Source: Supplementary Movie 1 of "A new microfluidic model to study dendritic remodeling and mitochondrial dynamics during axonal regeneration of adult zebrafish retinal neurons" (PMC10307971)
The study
The authors culture retinal neurons from adult zebrafish in two-compartment microfluidic devices, cut the axons by vacuum aspiration, and film what the neurons do afterwards. The optic nerve was crushed in the fish two days before culture.

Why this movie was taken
It follows individual neurites after axotomy on day 3 in vitro (DIV 3), so that their identity need not be judged from still pictures alone. Cells are from Tg(Tru.gap43:GFP) fish; GFP, shown in grey, labels outgrowing neurons (retinal ganglion cells). It is one live-imaging strip: somatodendritic compartment with cell bodies on the left, microgrooves (450 µm long) in the middle, axonal compartment on the right. Axons were cut at the border between microgrooves and axonal compartment. A yellow arrowhead marks a groove to watch. Imaging began immediately after axotomy, stated as 0-8 h post injury; the protocol gives 30 min between frames. No clock or scale bar is visible in the frames supplied.

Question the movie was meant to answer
What happens to the neurites in and around the microgrooves, including at the arrowhead, in the hours after axotomy?

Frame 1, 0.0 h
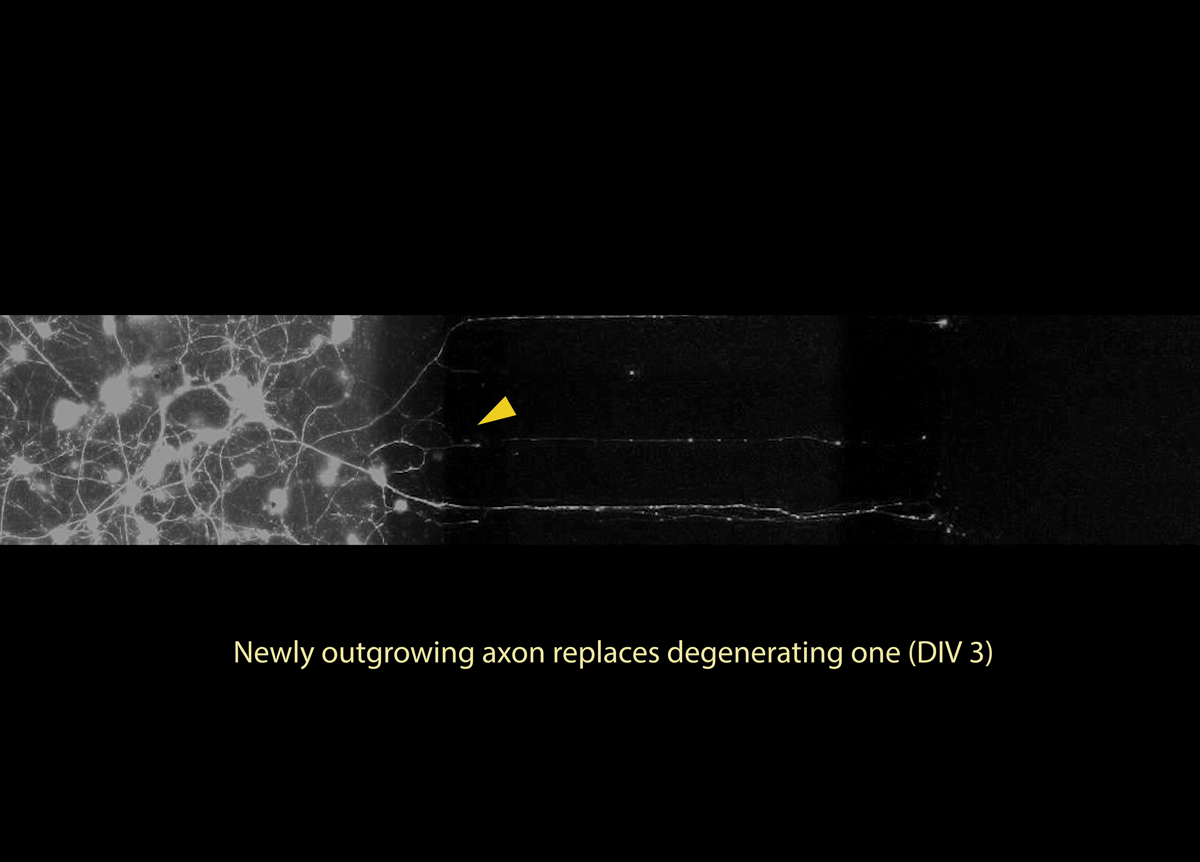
Adult zebrafish retinal ganglion cells, unlike those of mammals, can regrow a cut optic axon, and this culture isolates that ability. GFP from the gap43 reporter marks neurons that have switched on a growth programme, probably primed by the optic nerve crush before culture. Their somata and a dense mesh of branching neurites fill the somatodendritic compartment. The narrow grooves admit neurites but exclude cell bodies, so the longest processes, mostly axons, can be cut far from their somata. Each axon normally depends on its soma for proteins, organelles and membrane carried along microtubules. Severing it forces the stump to reseal and rebuild a growth cone, or else to die back, while uncut neighbours may take its place.

The cut is fresh: the axonal compartment holds almost no labelled axon, and fibres stop near the groove exits, with bright spots at some ends and fragments beside the lowest bundle. Those spots could be swollen stumps or debris. Proximal segments still span the grooves, the lower ones as a thick, probably multi-axon bundle. The arrowhead groove holds a thin, beaded axon, perhaps already stressed, though varicosities also occur in healthy axons. Shorter neurites lie at its entrance, candidates for later ingrowth.

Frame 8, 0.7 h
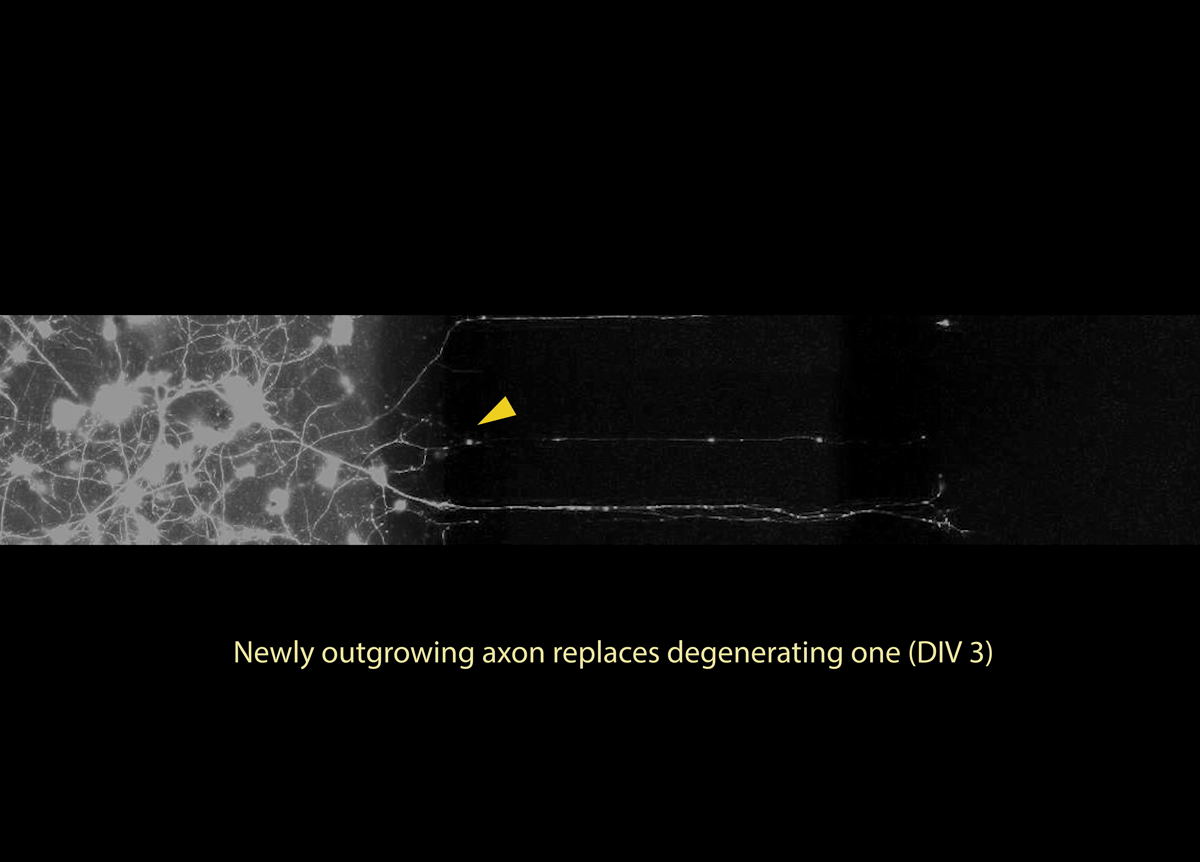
The arrowhead axon is already coming apart at its soma end, less than an hour after the cut. The first stretch of its shaft inside the groove has lost most of its label, and the axon now begins at a bright swelling about 100 µm in. A thin arc that led toward this groove from the neurite network, probably the same axon's path to its soma, has broken into dots. The middle and distal shaft remains continuous and has partly brightened, with its large beads shifted by up to about 20 µm in opposite directions. This axon is therefore probably losing its soma connection as well as its far end, which would cut off transport; why it failed there, about 450 µm from the cut, the frames do not show.

At the groove mouth, the short neurite whose tip lay about 30 µm inside has become discontinuous. Its shaft now ends at the entrance and a bright spot remains ahead of it, either a retracting tip's remnant or a tip on a process too thin to see.

At the cut end of the lowest bundle, isolated beads are now joined into fine, splayed branches, one pointing into the axonal compartment and another turning along the groove border. The farthest bright bead has hardly moved, so the stumps have probably resealed and refilled along paths that already existed, using material already in the axon, without yet gaining ground. The main neurite network around the somata persists.

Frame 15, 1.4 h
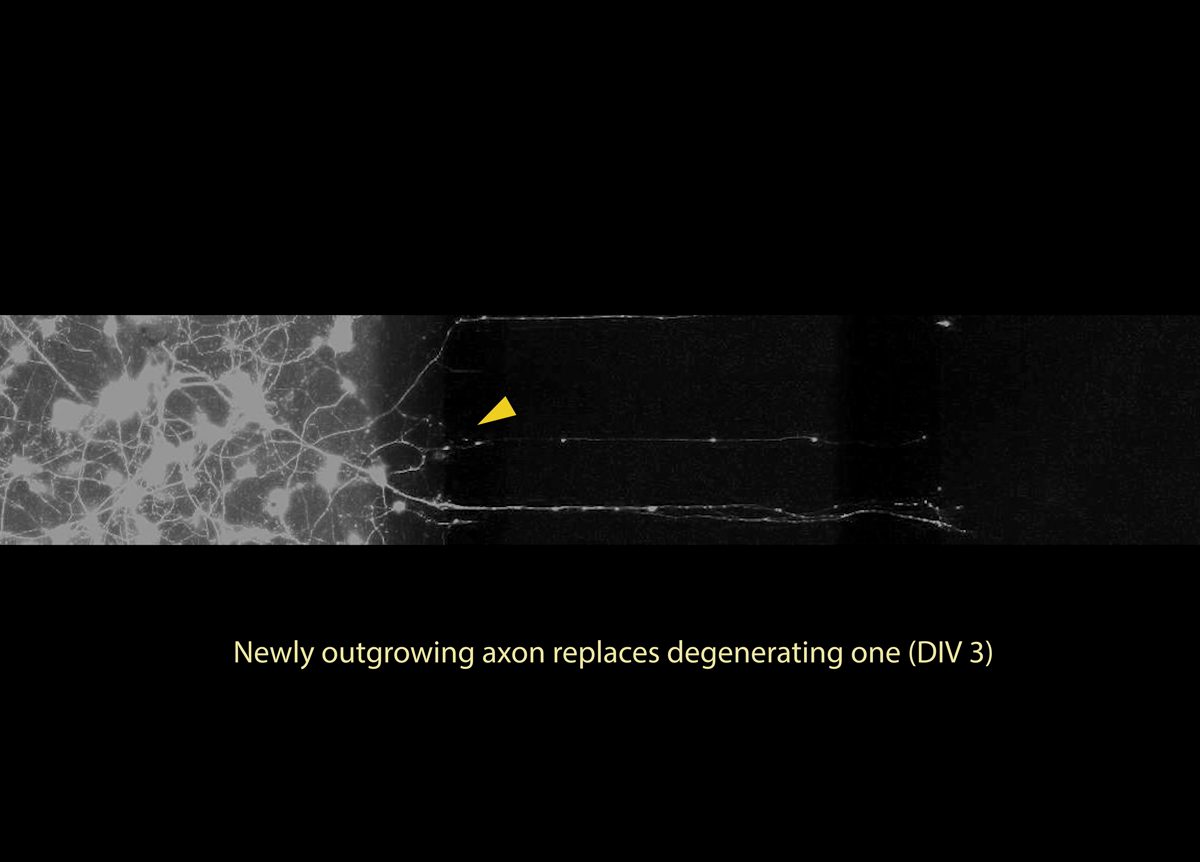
The old axon in the arrowhead groove now survives as an isolated length with a bright swelling at each end. Its soma-side swelling has moved slightly outward, leaving only a trace of label behind it, while the distal swelling has shifted slightly toward the soma. The shaft between stays continuous, and its large beads move only a few micrometres in differing directions, which argues against sustained directed transport. A length cut off from supply at both ends but not yet fragmented resembles the lag that precedes breakdown in other severed axons, though very thin links to either side could escape detection.

At the groove mouth, the bright spot has become elongated and joined to a faint process behind it, with a second bright tip at the entrance. It sits no deeper than the short neurite's tip did at 0 h, so this tip has probably retracted or beaded and recovered, without entering further.

At the cut end of the lowest bundle, activity is exploratory. The branch that turned along the border has mostly withdrawn to spots, while others still point forward near the exit, with little net gain. Such sampling is typical of growth cones choosing a direction. Around the somata the network persists, so the injury has not caused general collapse.

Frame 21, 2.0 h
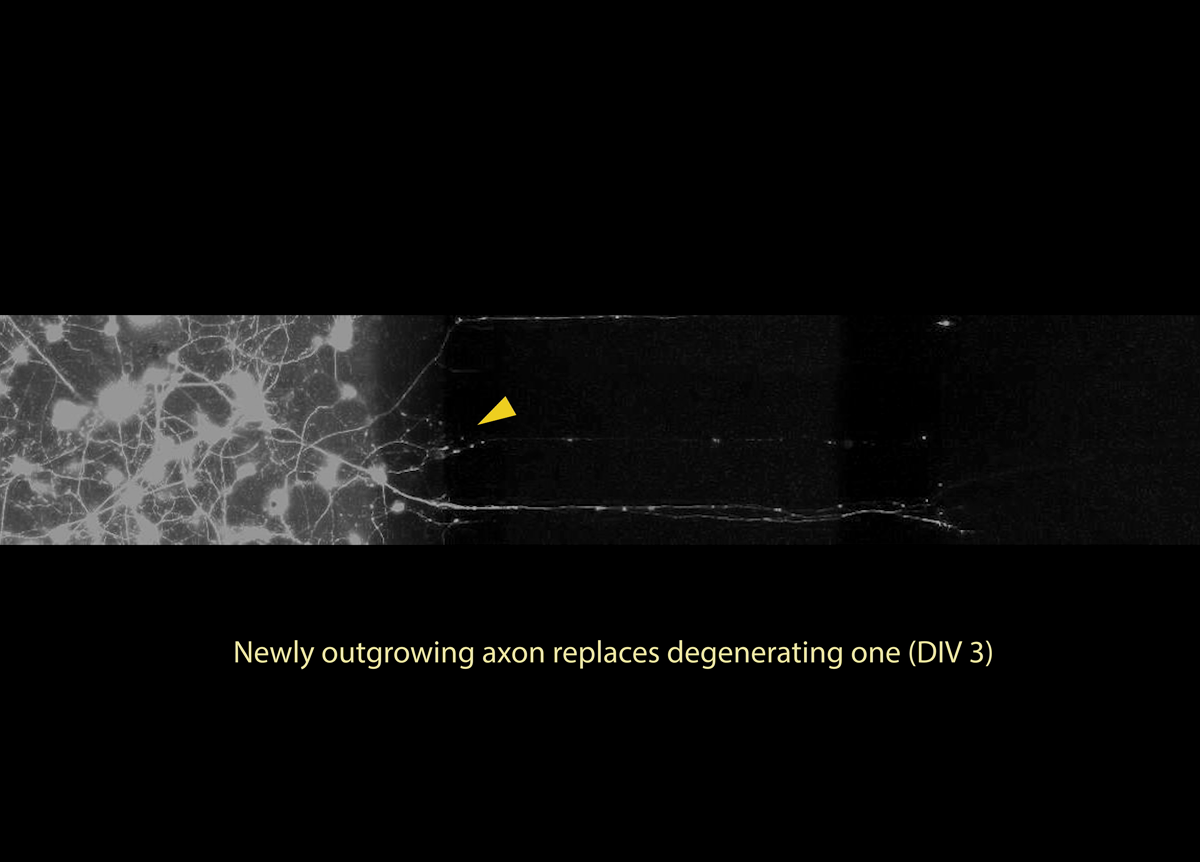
The old axon in the arrowhead groove is now breaking up. At 1.4 h a continuous shaft linked its beads, but only a faint row of separate fragments remains, and the stretch between the main beads has lost roughly nine tenths of its signal. The change from intact to broken within one interval suggests that a threshold was crossed. Calcium overload activating calpains is a likely route: in crushed rat optic nerve, calpain inhibition blocks fragmentation on the soma side of the injury (PMC5109185). Nothing here reports calcium. The soma-side stretch faded first, so lost connection to the soma fits better than damage spreading only backward from the cut. The neighbouring bundle dims along mid-groove but by much less, and stays continuous, so focus alone cannot explain the loss.

At the groove entrance, beaded neurites persist and their foremost tip has gained little ground, so degeneration is outpacing replacement. The lowest bundle keeps its splayed tips. A very faint, diffuse line reaches about 100 µm beyond them; at one time point it could be a thin new branch or something floating above the focal plane. Around the somata, most connecting neurites persist; the clusters look more compact, but overall brightness has also fallen, so no real contraction can be read from this.

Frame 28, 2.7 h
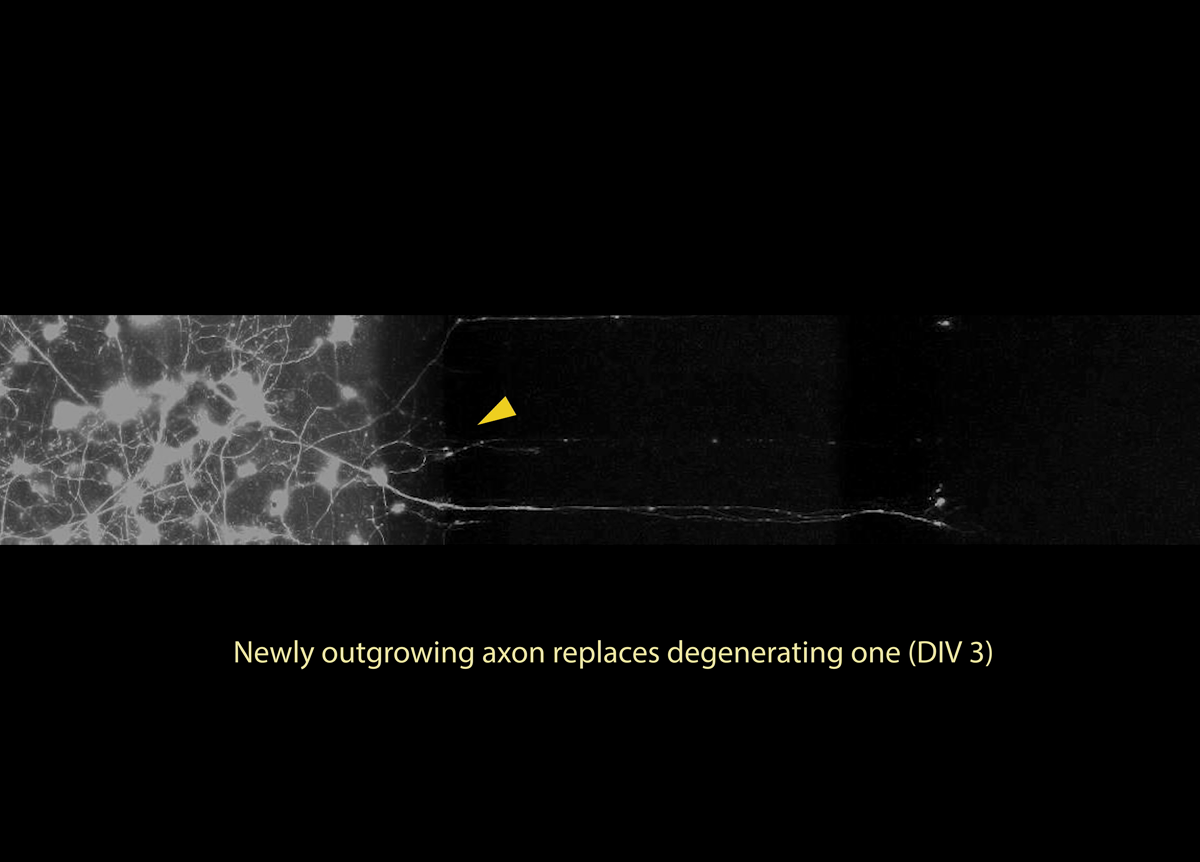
A new neurite is now growing into the arrowhead groove, and its base runs through the row of spots at the mouth, so these belonged to an ingrowing process. A continuous process runs in from the entrance and appears to split. One branch follows the old axon's line, and the other ends in a broad, brush-like tip, probably a growth cone. The front is roughly 50 µm further in than at 2.0 h, after two hours in which the foremost tip had stayed near the mouth, suggesting that microtubules and membrane now steadily back the actin-driven tip. Rapid filling of a thin, previously dim process could exaggerate the gain.

Ahead of it, the old axon has faded to a few dots, so its degeneration continues. The new process comes from the soma side, which fits replacement rather than repair of the fragments. Because one branch takes the old axon's line, a sprout from that axon's own soma-side remnant is also possible.

At the cut end of the lowest bundle, some splayed branches have given way to a bright swelling, probably a retracted or paused tip, while the shaft stays continuous. The faint line seen beyond it at 2.0 h is gone, so it was not lasting growth. Around the somata, neighbouring strands have merged into thicker ones, probably through adhesion and tension.

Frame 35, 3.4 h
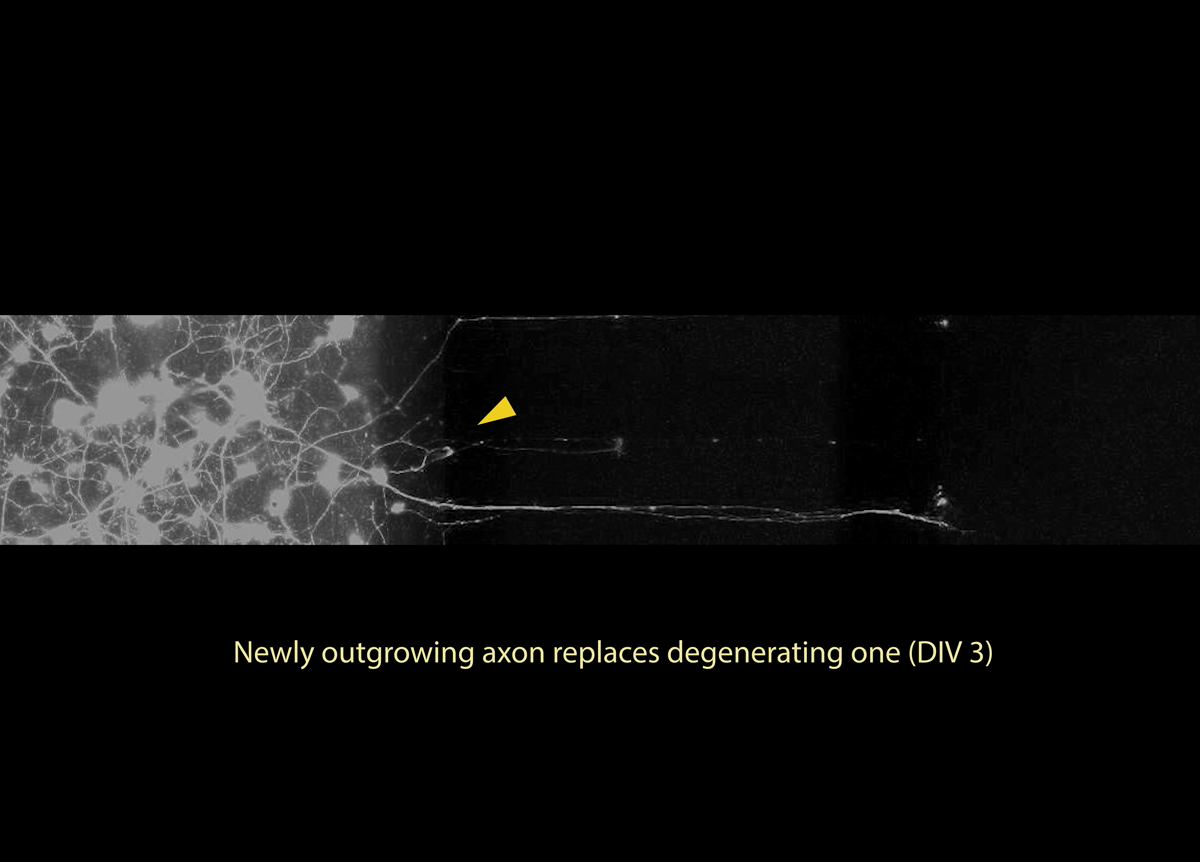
The replacing neurite is now in rapid, sustained growth along the arrowhead groove. Its broad tip, which spans much of the groove's width like a spread growth cone, has advanced roughly 70-90 µm since 2.7 h, trailing a thin, continuous shaft. This is faster than its earlier entry and too far for filling of a dim process alone to explain easily. Microtubule extension and membrane delivery from the soma side are probably keeping pace with actin at the front, while the walls limit turning.

The advancing branch runs beside the old axon's line. The sister branch on that line has mostly faded, perhaps retracted as one branch won. Farther on, the old axon's main remnants have stayed in place, as expected of inert debris, and the growth cone has yet to pass them.

A short neurite has also lengthened at the lower groove entrance. The cut bundle's tip shows little net gain. The soma clusters look broader and closer together, but the whole compartment is brighter, so true approach is uncertain.

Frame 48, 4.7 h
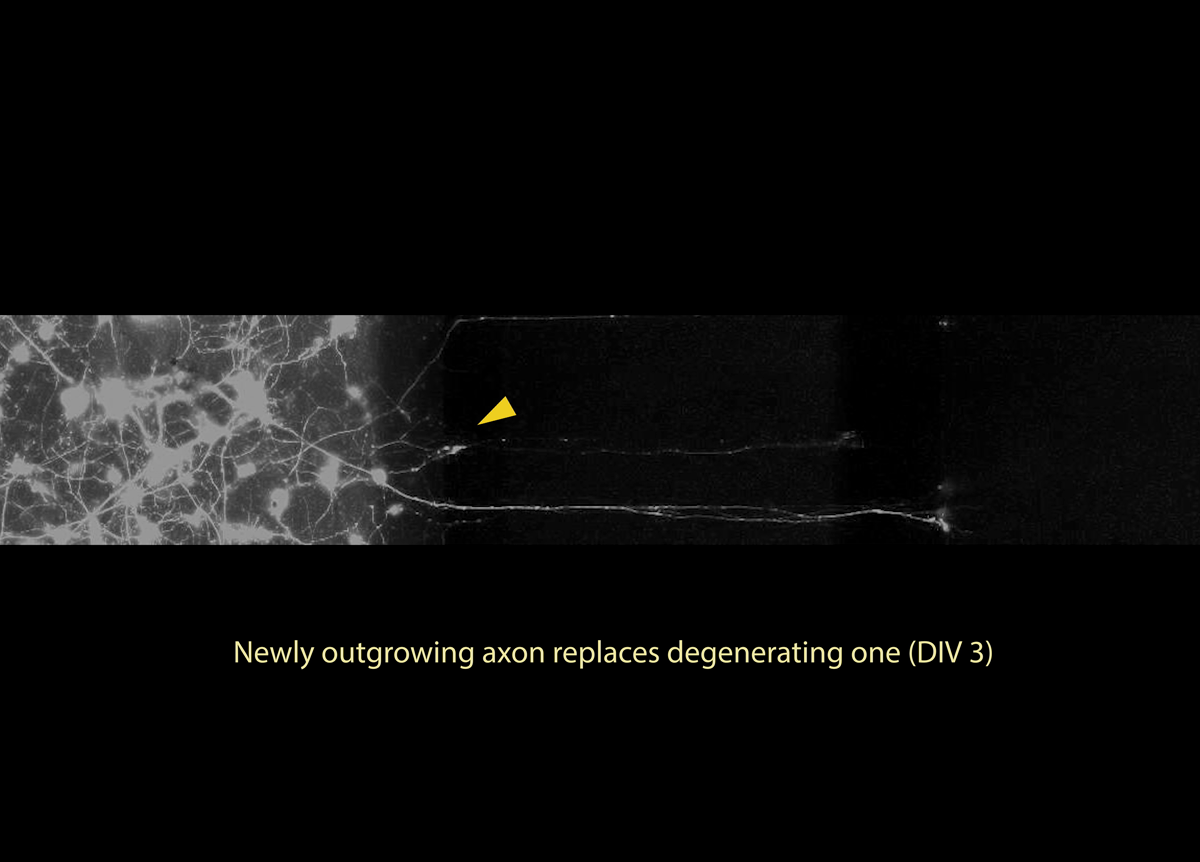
The replacing axon has almost filled the arrowhead groove, now elongating faster than in any earlier interval. Its growth cone covered roughly 200 µm in 1.3 h, at a fairly even pace, leaving about 75 µm to the exit. Such steadiness suggests that microtubule assembly and membrane supply from the soma side are keeping up, while the narrow channel favours straight growth. The shaft is thin and faintly beaded but continuous, so here beads do not mean breakdown.

The old axon's brightest distal fragment disappeared before the growth cone reached it, so fragment loss does not require contact with the newcomer. The growth cone later crossed to the old axon's line, perhaps steered by the wall or residual material. A second bright tip at the entrance has advanced only slightly.

A second old axon seems to be failing, in the uppermost visible groove. Its distal part is down to about a third of its starting signal and the spot at its exit to under half, while the lowest bundle has not faded in this way; it runs along the field edge, so drift out of view could contribute.

The cut bundle's tip has become brighter and more branched with little net advance, consistent with continued remodelling. Around the somata, one cluster has separated into rounder masses joined by strands.

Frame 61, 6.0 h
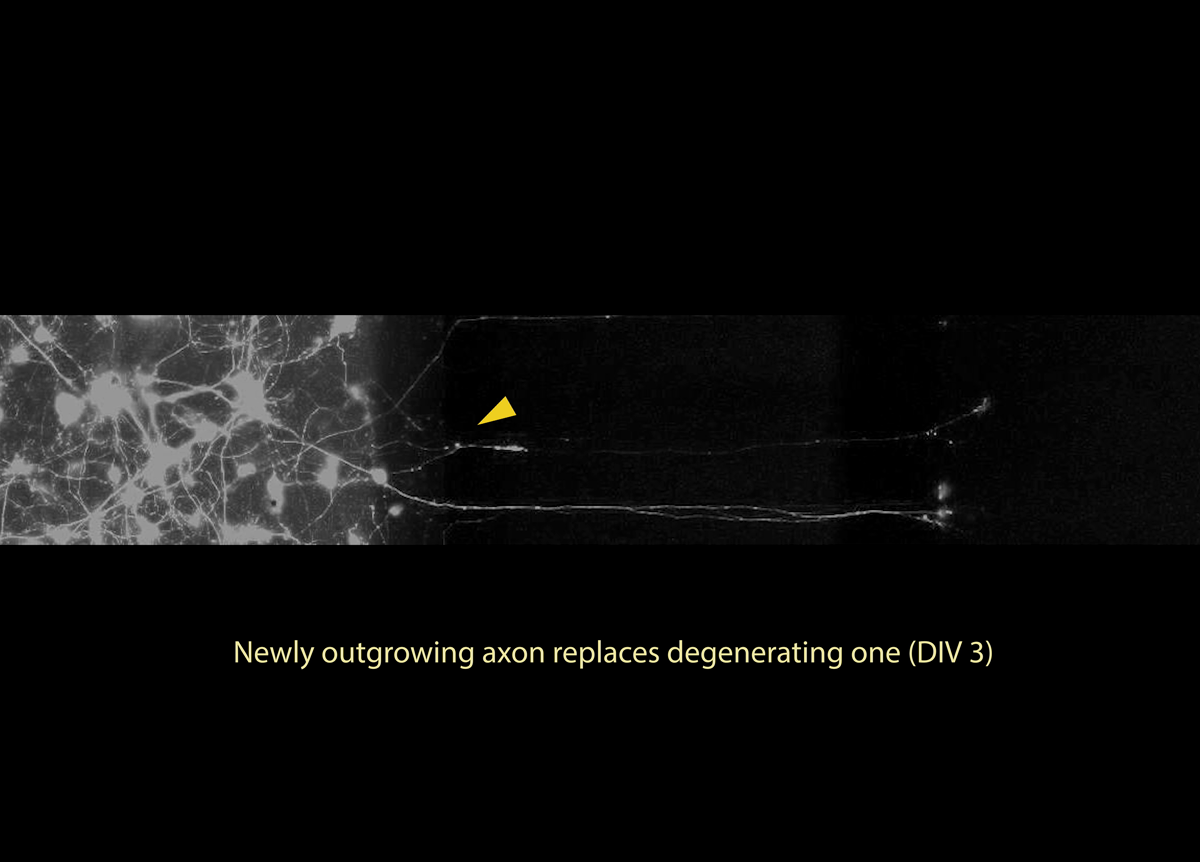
The replacing axon has left the arrowhead groove and entered the axonal compartment, completing the replacement of the degenerated one along this path. Its growth cone covered about 105 µm by 5.4 h, matching its earlier pace. It then stopped advancing along the groove's direction. Its tip lies about 35 µm to the side, on a distal part that now slants away from near the exit, and the axon is only some 15 µm longer. Losing the guiding walls probably let the growth cone explore sideways. Small spots left near its former straight path suggest that a side branch or adhesions were abandoned, though the shaft may also have swung under tension.

A second neurite probably follows: the bright tip that had waited at the entrance has moved roughly 55 µm into the groove, more slowly than the pioneer. At 5.4 h it lay a few micrometres to the side of the pioneer's shaft, as a separate neurite would. It now coincides with that shaft, so it may be using it as a track, but a bolus of material travelling inside the pioneer itself would look similar.

The cut bundle keeps remodelling without clear advance, and a neighbouring spot has brightened, perhaps another tip. Around the somata, taut strands now stand out between clusters, consistent with tension, although a dimmer background also makes them clearer.

